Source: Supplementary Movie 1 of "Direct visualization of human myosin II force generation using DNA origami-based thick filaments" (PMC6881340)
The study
The authors build artificial thick filaments from a DNA origami rod (the backbone). Six 40 nm DNA linkers, 42.8 nm apart along one side, each can carry one recombinant human muscle myosin IIa S1 (motor domain plus lever-arm domain). They study how the heads move when interacting with actin filaments. There are no cells; everything is purified.

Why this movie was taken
To image single S1 molecules directly while they work. Filaments and actin lie sideways, weakly adsorbed on a mica-supported lipid bilayer, in about 190 nM ATP (estimated) released from caged ATP by light. This is high-speed atomic force microscopy, with no fluorescent marker: the colour scale shows surface height, normally brighter for taller. Single panel, 3 frames, 400 ms apart; no printed clock or scale bar. Image area 66 × 96 nm, enlarged 10 times, so the visible blocks are the original pixels (about 3 nm). The frames carry no labels, and the text does not say which band is actin and which is the DNA rod.

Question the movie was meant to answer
Does the shape or orientation of S1 relative to the actin filament change over time in the presence of ATP, and if so, how?

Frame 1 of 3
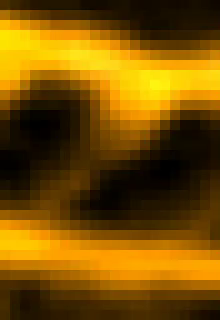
Here a human myosin IIa S1 head appears to bridge an actin filament and the DNA origami rod that stands in for a thick-filament backbone. S1 has a motor domain that binds actin and splits ATP, and a lever arm, here tethered to the rod by a 40 nm DNA linker. In muscle myosins generally, ATP releases the head and its hydrolysis primes the lever; rebinding then triggers the lever swing and phosphate release (in cardiac myosin the swing comes first, PMC6748826), and ADP release leaves a tightly bound rigor head. ATP releases human IIa S1 from actin at about 1.7 per µM per second (PMC3779741), so at 190 nM a rigor head should wait about 3 s. Frames 400 ms apart may therefore catch long-lived attached postures but not the swing itself.

The head now looks attached: a bulky, tall projection, compatible in size with one S1, merges with one filament, then tapers obliquely into a low, faint strand reaching toward the other. The filament at the bulky end is therefore probably actin with the motor domain docked on it, and the other the rod, with the strand being distal lever arm plus linker. That assignment is inferred, and at about 3 nm resolution the motor–lever boundary is not visible. The low outline of the head slants roughly 25–30° from the perpendicular to actin, toward the strand's rod end. This gives a starting orientation, but one frame cannot say whether the lever is pre- or post-stroke.

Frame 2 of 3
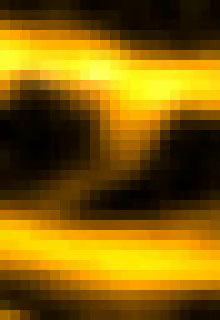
The S1 head stays on actin across this 400 ms step while the part projecting from the filament pivots. Its body next to actin keeps its place along the filament to within about 1 nm, but its outer end moves some 4–5 nm along actin, away from the side where the strand meets the rod. The head's low outline therefore becomes more upright, from roughly 27° to 15° off the perpendicular. The height also reaches about 2–3 nm further toward the rod. The faint strand still slants from the tip to the rod, its middle carried about 2 nm the same way as the tip. A fixed base with a shifted outer part fits the lever arm, or the whole head, pivoting about a docked motor domain better than detachment and rebinding elsewhere, although a brief release between scans would be missed.

This could be part of a lever swing, but thermal rocking or linker tension could give a shift this small. Both filaments also read taller, and a high spot already present on actin about 20–25 nm from the head's base becomes more prominent, so part of the apparent lengthening of the head may come from changed tip contact. The sideways pivot is less easily explained that way. Neither nucleotide state nor stroke direction can be assigned.

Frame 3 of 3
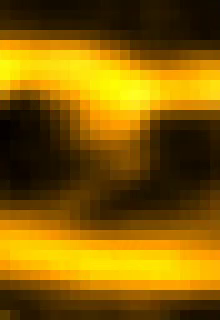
The S1 head still spans actin and the rod, but over this step its posture changes most at the actin end. The thick part of the head shifts about 6 nm along actin, and the tallest spot at its base about as far or slightly further, toward the side where the strand meets the rod. The outer tip shifts only 1–2 nm along actin, and the middle of the strand moves about 3 nm the opposite way. The head therefore looks bent: its tall core now stands nearly perpendicular to actin, while its low outer part slants the opposite way from before, by roughly 15°. Both filaments move only about 1–3 nm, mainly across their length and in the same direction, so drift alone does not explain this.

Unlike the previous step, this one is not a pivot about a fixed dock. Tilting of the head or lever during a stroke could do it, as could rebinding about one actin subunit (5.5 nm) away; local actin sliding is not excluded, because actin's smooth outline marks its lengthwise position poorly. Both steps turn the head's outline the same way, as the authors' legend of a two-step lever-arm swing would need; a later paper cites two 4 nm steps from this work's AFM images (PMC8269045). Across three frames S1 changes orientation and bends without visible detachment, but actin polarity and nucleotide state are unknown, so calling it a power stroke remains inference.

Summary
Human myosin IIa S1 converts ATP turnover into movement: its motor domain binds actin, and its lever arm passes the resulting rotation to the backbone, here through a DNA linker. At about 190 nM ATP, the published rate for ATP-induced release of human IIa S1 (PMC3779741) implies a wait of about 3 s in the nucleotide-free state, so 0.8 s probably covers one cycle at most.

At 0 s, one S1-sized head bridges two filaments. Its bulky end meets the presumed actin, and a faint strand, probably distal lever plus linker, slants to the presumed rod. By 0.4 s the head stands more upright: its outer end has moved 4–5 nm while its body next to actin stays in place. By 0.8 s its thick part lies roughly 6 nm along actin, toward the strand's rod attachment, while its tip moves little along actin. The tall core is then nearly perpendicular and the low outer part leans the opposite way, so the head looks bent. S1 therefore appears to change posture while bridging both filaments in every frame. Which step of the ATP cycle drives this is not visible.

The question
Yes, the orientation of S1 relative to actin changes, and its shape appears to bend. From frame 1 to 2 the outer part pivots over a fixed base, from roughly 27° to 15° off the perpendicular. From frame 2 to 3 comes the clearest change: the actin end shifts by about 6 nm and the slant of the low outline reverses. Both steps turn the outline the same way, which suits the authors' description of a two-step lever-arm swing. Each frame shows the head in contact with actin, although release and rebinding within 400 ms would be missed. The paper's second movie, which its legend calls a reversed swing, shows a head go from slanted (about 30°) to more upright (about 15°) and back, so a tilt as small as the first step need not be a one-way stroke. Thermal tilting, rebinding one actin subunit away or filament movement could also produce these changes, because filament identity, actin polarity, nucleotide state and a no-ATP comparison are all missing.

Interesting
First, the visible strand spans only about 20–25 nm, well short of the nominal 40 nm linker, even though it may include some lever. If the linker is duplex DNA, which bends little over this length (persistence length 56 nm, PMC4267637), the missing part more probably lies on the rod or is unresolved than hangs as a slack loop. A slack linker would let the head turn without loading the rod. Confidence is low to moderate. Linkers of different length should change the visible span and the tilting range.

Second, the presumed actin steps about 6–9 nm toward the rod near the head in all three frames. The rod steps the same way, by roughly 5–7 nm, along the same stretch, so a shared slope of the two filaments or scan distortion explains much of it; bending of actin by the head is not needed. Confidence in bending is low. Imaging the same segment before binding and after release would distinguish these.

Third, a high spot sits on actin 20–25 nm from the head's base in every frame and is most prominent at 0.4 s. Similar spots, at varying positions, recur in the second movie. They are therefore unlikely to mark a passing motor contact, and more probably reflect an actin helix crest or a tip effect. Confidence is low. Imaging bare actin, with ADP and nucleotide-free controls, could test it.

